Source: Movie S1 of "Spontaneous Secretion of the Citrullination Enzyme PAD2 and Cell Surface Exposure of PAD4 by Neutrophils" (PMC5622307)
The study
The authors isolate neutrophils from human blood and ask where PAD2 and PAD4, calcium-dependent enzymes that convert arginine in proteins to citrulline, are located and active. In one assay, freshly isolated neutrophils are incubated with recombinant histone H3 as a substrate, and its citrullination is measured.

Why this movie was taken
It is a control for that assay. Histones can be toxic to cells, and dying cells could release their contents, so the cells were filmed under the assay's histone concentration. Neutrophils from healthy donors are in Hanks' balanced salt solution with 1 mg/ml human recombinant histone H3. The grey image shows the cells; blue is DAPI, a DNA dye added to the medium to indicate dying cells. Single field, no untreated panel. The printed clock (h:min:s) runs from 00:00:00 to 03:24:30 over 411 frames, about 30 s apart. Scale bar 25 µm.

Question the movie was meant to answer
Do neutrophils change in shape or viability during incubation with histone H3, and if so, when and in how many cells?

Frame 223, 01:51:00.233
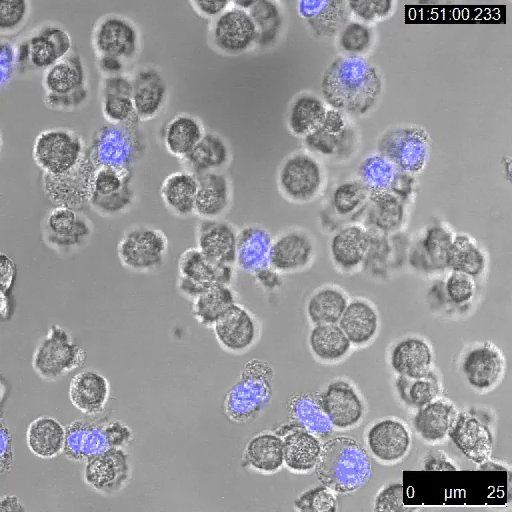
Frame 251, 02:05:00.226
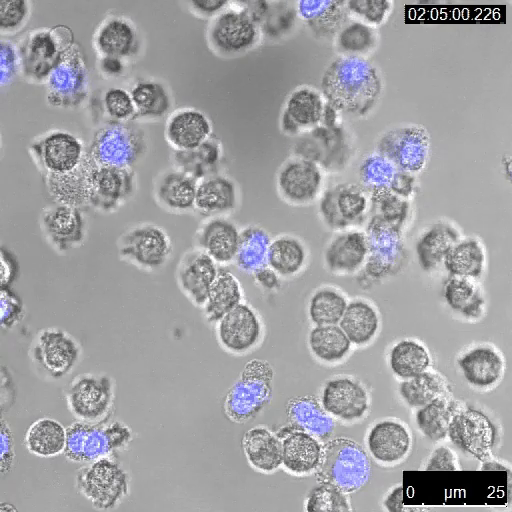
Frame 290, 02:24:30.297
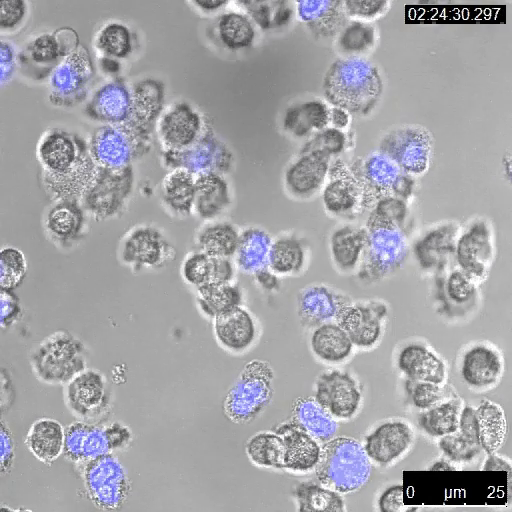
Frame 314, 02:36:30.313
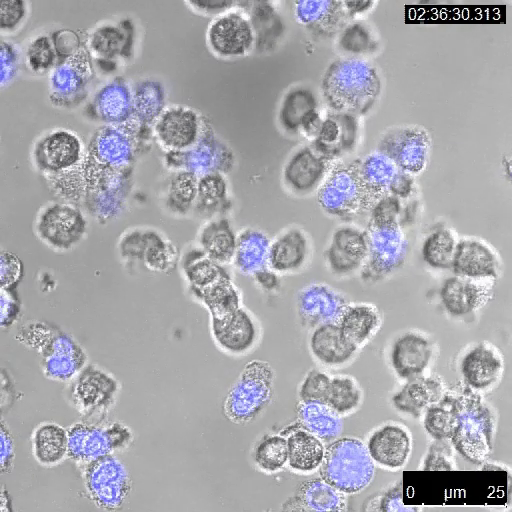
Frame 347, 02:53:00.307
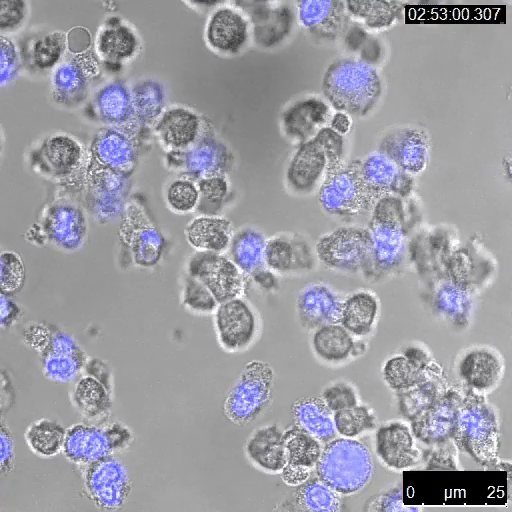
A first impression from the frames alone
Dead nuclei wait for hours, then expand into smooth discs, roughly in order of death. Seen: nuclei that had stained by 2 to 19 min stay compact or lobed for a long time, then lose their lobes and become smooth, even DAPI masses that fill the remnant. The lower swollen cell converts at about frames 269-314, the upper one at about 328-386, and the lower-left one at about 375-398. The mid-field cell looks smoother and rounder by 398-410, though this is less certain. The lag is about 2 to 3 h, and each conversion takes roughly tens of minutes. The order seems to follow the order of staining, but the right-cluster cell stained at about 18:00 is an exception. The DNA stays within the outline. Established: PAD4 citrullination and neutrophil proteases can loosen chromatin. Inference: a slow post-lytic clock (enzyme digestion, or nuclear lamina failure) ends in a switch-like swelling. The added cationic H3 may enter the remnant and hold the DNA together, so that loosening does not become a trap.

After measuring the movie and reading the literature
Some burst neutrophils' nuclei smooth out hours later
In one film of human neutrophils, 3 of 7 nuclei that took up the DNA dye early and could be followed for over two and a half hours swelled two- to three-fold and lost their lobes, while the other 4 did not swell; the cause was not tested.

The cause cannot be tested here: this is one film of one field, with no H3-free panel, inhibitor, lamin stain or z-stack. What can be tested is whether dead nuclei really change.

Neutrophil nuclei usually keep their lobes after simple lysis; in NETosis chromatin swells first and the membrane gives way last. In this film 3 of 7 nuclei that stained early and were followed for 166 minutes or more swelled after DAPI had already entered. They grew 2.9-, 2.7- and 1.9-fold before the late refocus, reaching half of that about 136, 162 and 155 minutes after staining. Grey texture, largely independent of blue clipping, fell by half or more. The lower cell's outline stayed fixed as chromatin filled it. Of 18 nuclei stained later, none expanded, but 16 were followed for under 90 minutes.

Much counts against the stronger reading. The lower nucleus does not wait and switch; it climbs from about frame 136 and loses texture throughout. The upper nucleus's last jump is a refocus. Four of seven long-followed nuclei did not expand: right-cluster A and B, the mid cell and c300_400, although c300_400 reached 1.3-fold and the mid cell grew smoother amid a focus change. Solidity did not separate the groups. The three expanders are the three earliest stained, but two were already ghosts in frame 1, so staining order is not death order; only the lower-left cell's death was filmed. A cropped top-edge nucleus also smoothed.

My best explanation is post-lytic loosening: enzymes in the remnant cut lamina and histones and chromatin swells passively. It rests on other work: isolated nuclei expand with elastase or PAD4 plus calpain, NETosis swelling is passive once begun, and neutrophil proteases clip H3 in this assay. Ionic swelling or light damage remains open. The role proposed for added H3 is untested, and DNA is said to stay inside necrotic neutrophils anyway.

The source paper uses the movie only for viability to 45 minutes; Figure 5 and the supplement show no nuclei. The nearest paper opened is PMC6138659; what is left as new is contained swelling after permeability, in three cells. The decisive test is nuclear area against time in detergent-killed neutrophils, with and without H3, inhibitors and reduced light.

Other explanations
1. Focus/drift: refocuses at frames 57 and 405-410 do change areas and account for the last step of the upper cell and perhaps the mid cell. Against it for the 3 main cells: growth over 70 min or so while most other nuclei stay near 1.0x in the same frames. About 5%.
2. Display clipping: 58% of lower-nucleus pixels exceed blue 250 at frame 400 vs 23% at 100, so intensity and dilution cannot be read and part of the DAPI smoothness is display. Against: grey texture halves and area grows. About 5%.
3. Non-enzymatic loosening: ionic/osmotic swelling, slow H3 or DAPI loading, light damage of DAPI-bound DNA. Fits the bias to early-stained nuclei; unequal response of equally exposed cells is against. Not separable here. About 20%.
4. Classical NETosis begun before lysis: against, LL is still lobed after it lyses and no DNA is extruded; for lower and upper the history before frame 1 is unknown. About 10%.
5. Added H3 holding the DNA together: no H3-free control; DNA is reported to remain inside necrotic neutrophils anyway. Untested; it concerns containment, not swelling.

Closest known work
Nearest: PMC6138659 (opened, passages), chromatin swelling in NETosis. Same: lobes lost, chromatin expands to the membrane, passive after a point of no return. Differs: PMA-stimulated, swelling starts at about 56 min and membrane rupture comes last.
PMC5423591 (opened, passages): ionomycin opens membranes to PI within 15 min, DNA then leaks slowly over 3 h; DNA stays in necrotic cells. Same: permeability first. Differs: leakage, not a contained disc.
PMC6817590 (opened, passages): isolated nuclei expand with elastase, or PAD4 then calpain. Same: no living cell needed. Differs: added enzymes.
PMC7461478 (opened, passages): histone H4 permeabilises neutrophils; nuclear course not described in what I read.
PMC11384698: search opening only. PMC7132277: not available.
Left as new: the single-nucleus time course of contained swelling after the membrane is already permeable, in 3 cells.

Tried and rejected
Switch at frames 269-314 in the lower cell: rejected. Order of death: the 3 expanders are the earliest stained of 7 (1/35, post hoc), but 2 were ghosts at frame 1, so this does not establish it. Mid cell as an expander: rejected on area. Solidity as a lobe measure: does not discriminate. Third ghost at left: faint DAPI gone after the frame-57 refocus, not usable. DAPI intensity/dilution: clipped. Script failures: a check (argument), a check (stopped at unstained cells; completed). Correction to my first draft: 18, not 19, late nuclei with plateau statistics.

